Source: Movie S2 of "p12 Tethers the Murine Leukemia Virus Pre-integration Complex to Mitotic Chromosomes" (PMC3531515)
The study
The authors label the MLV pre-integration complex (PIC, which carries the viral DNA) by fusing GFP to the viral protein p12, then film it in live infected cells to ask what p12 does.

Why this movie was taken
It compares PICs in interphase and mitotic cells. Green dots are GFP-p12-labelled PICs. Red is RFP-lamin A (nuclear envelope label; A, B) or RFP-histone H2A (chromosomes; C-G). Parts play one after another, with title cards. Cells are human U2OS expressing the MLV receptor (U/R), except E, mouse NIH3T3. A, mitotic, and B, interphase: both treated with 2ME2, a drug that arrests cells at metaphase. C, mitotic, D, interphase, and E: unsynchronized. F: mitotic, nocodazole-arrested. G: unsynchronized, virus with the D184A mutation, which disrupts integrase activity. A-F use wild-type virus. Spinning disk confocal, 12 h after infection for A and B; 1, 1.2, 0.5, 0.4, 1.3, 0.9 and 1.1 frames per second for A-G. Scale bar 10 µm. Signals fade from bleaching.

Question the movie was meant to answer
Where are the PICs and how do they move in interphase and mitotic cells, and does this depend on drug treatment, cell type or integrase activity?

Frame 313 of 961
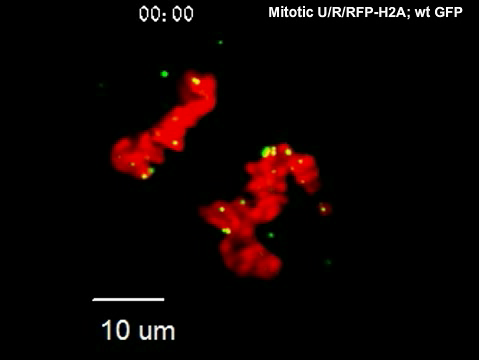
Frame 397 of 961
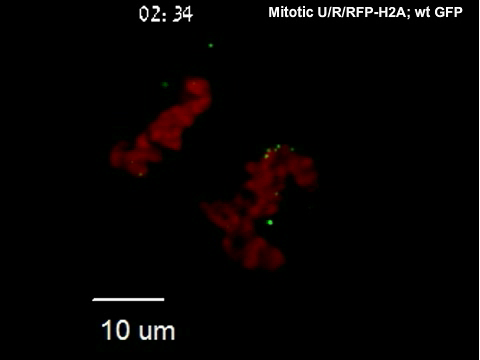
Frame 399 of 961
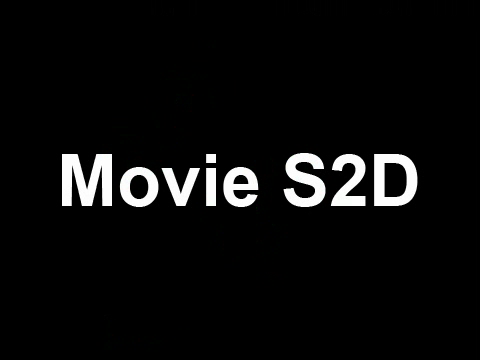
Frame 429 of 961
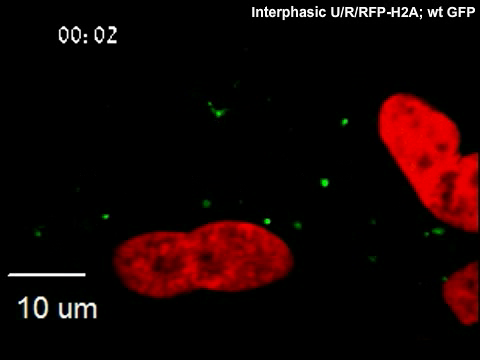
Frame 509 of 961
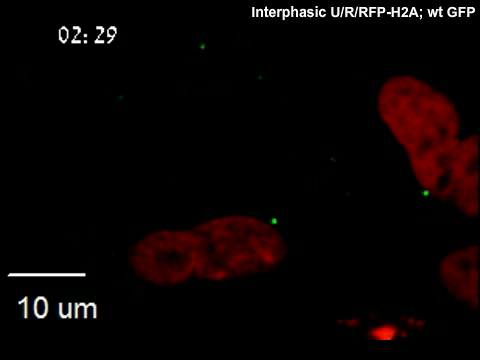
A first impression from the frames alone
No PIC is clearly filmed arriving at or leaving mitotic chromosomes, so capture seems to be over early. Seen: in C (2 min 34 s), E (47 s), F (61 s) and G (23 s) most PICs are already on chromatin at time zero, and no convincing arrival or release follows. In interphase cells PICs are scattered micrometres from the nucleus. Unbound mitotic dots wander little, with 49-68% still near the same place after about 11 s. Inference: slow wandering in mitotic cytoplasm seems a poor way to collect most PICs. Capture may be a brief burst around envelope breakdown, may start from PICs waiting at the envelope, or may involve active gathering. Slow accumulation over a long mitosis remains possible, especially in the arrested cell.

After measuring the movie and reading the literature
Viral complexes already sit on chromosomes when filmed
In four short films of dividing cells most virus dots are on chromosomes from the start and none is tracked arriving or leaving, but the films are too limited to rule arrivals out; the same paper already reports attachment as the nuclear envelope breaks up, and a later one shows it can also occur during an arrested division.

What failed comes first. The key test, tracking a dot from cytoplasm to chromosome, finds none in the four labelled mitotic parts of Movie S2, but also none in Movie S3A, where docking is plainly visible. A zero from this test therefore says little. Envelope breakdown was not filmed for the S2 cells, so when they captured their complexes is untested.

What is seen: murine leukemia virus complexes are mostly on chromosomes from the first frames in C, F and G (about 83-87% of detections) and about half in E, and the bound fraction rises in none of the four. Unbound dots are few and move little: 59-78% are still near the same place after 11 s, against 2% in interphase part D and 8% for a docking-defective mutant in mitosis. Two dots, one in C and one in E, do appear on chromatin during filming; a single plane cannot tell arrival from refocusing. Other late-starting tracks in F and G were not verified.

The transition itself is filmed elsewhere in the paper. In the one entering cell I could measure, S3A, dots on chromatin go from 41 of 443 detections to 37 of 52, with arrowheads and clock excluded; my earlier, larger figures were contaminated by them. In S3B dots appear to settle as the lamina opens (by eye). The paper says this directly: docking coincides with envelope breakdown and about 2 min separate first docking event from the rest. Its Fig 2 shows the later static state, Fig 4 the release on exit and Fig 5C retention.

The first reader's wider inference is only partly right. Low mobility of leftover dots need not describe the dots that docked: before docking, S3A dots lie a median 2.1 µm from chromatin and only 23% of unbound ones are retained at 12.6 s. Whether leftovers are glass-attached, endosomal or defective is unknown. Capture is also not confined to breakdown: the same group later exposed cells already arrested in mitosis and saw docked cores at 45 min and more at 1 h, without polymerised microtubules or active-transport-like paths. So active gathering is not required, though I ran no diffusion model.

Conclusion: mostly bound at the start in three of four parts, without visible build-up, is confirmed; absence of arrivals is not established. The early-docking explanation is already in the source paper, and exclusivity is contradicted by its sequel. Little is left as new beyond a possible slow trickle in normal metaphase, which needs fast 3D imaging.

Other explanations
1. Slow capture continues and was missed. For: failed crossing control, small exposure, two de novo dots, docking after arrest. Against: flat bound fraction, 4 of 4 parts, though bleaching could hide a small rise. About 35% as a minor addition; for the nocodazole cell F more, since its time of arrest relative to infection is not stated.
2. Active gathering is required because unbound dots barely move. Unbound S2 dots do barely move, but could be leftovers (glass-attached, endosomal or defective); identity untested. S3A pre-docking dots are more mobile (retained .23 at 12.6 s, >0.8 µm from chromatin) and lie a median 2.1 µm from chromatin. Docking occurs without polymerised microtubules or active-transport-like paths. No diffusion model was run. About 5%.
3. PICs wait at the envelope. The 2.1 µm median fits loosely; untested. Compatible with the best account.
4. Focus, bleaching, compression or repeated frames hide exchange. Not excludable for brief events.
5. S3A jump is partly refocus: on-chromatin detections fell to 0 in some late frames, so focus or detection fluctuates. Not testable in one plane.

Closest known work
Nearest: PMC3531515 (source, opened): same virus and cells, reports breakdown-timed docking. Left as new: only the absence of tracked exchange in S2, which is weak. 
PMC4650138 (opened, passages): same group and label; docking in already-arrested cells at ~40-45 min, more at 1 h, without polymerised microtubules; answers much of the proposed nocodazole test. 
PMC12125541 (opened, passages): foamy virus Gag tethers practically immediately on envelope breakdown; other virus, fixed synchronised cells. 
PMC6021111 (opened, passages): p12 on chromatin only between envelope disassembly and decondensation; no arrival counts. 
PMC9868124 (opened, passages): papillomavirus delivery in prometaphase along spindle microtubules; different route.

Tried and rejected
My first report used S3A counts (10.0 of 11.8 bound) contaminated by moving arrowheads and clock digits; replaced by checks. The first static mask also removed persistent whitish PICs, making E, F and G look less bound; replaced by fixed regions. A whole-frame blue mask was not used in C, E, F and G because compression tints real dots there. Three C 'crossings' were scale-bar pixels. The bright patch atop F's plate pre-exists and changes with compression. Clean S3A post-docking retention on chromatin is only .41 at 12.6 s (32 pairs): chromosomes move, arrowhead masking hides dots and frames fluctuate, so stability after docking is not shown by my S3A data. S3B was not quantified.

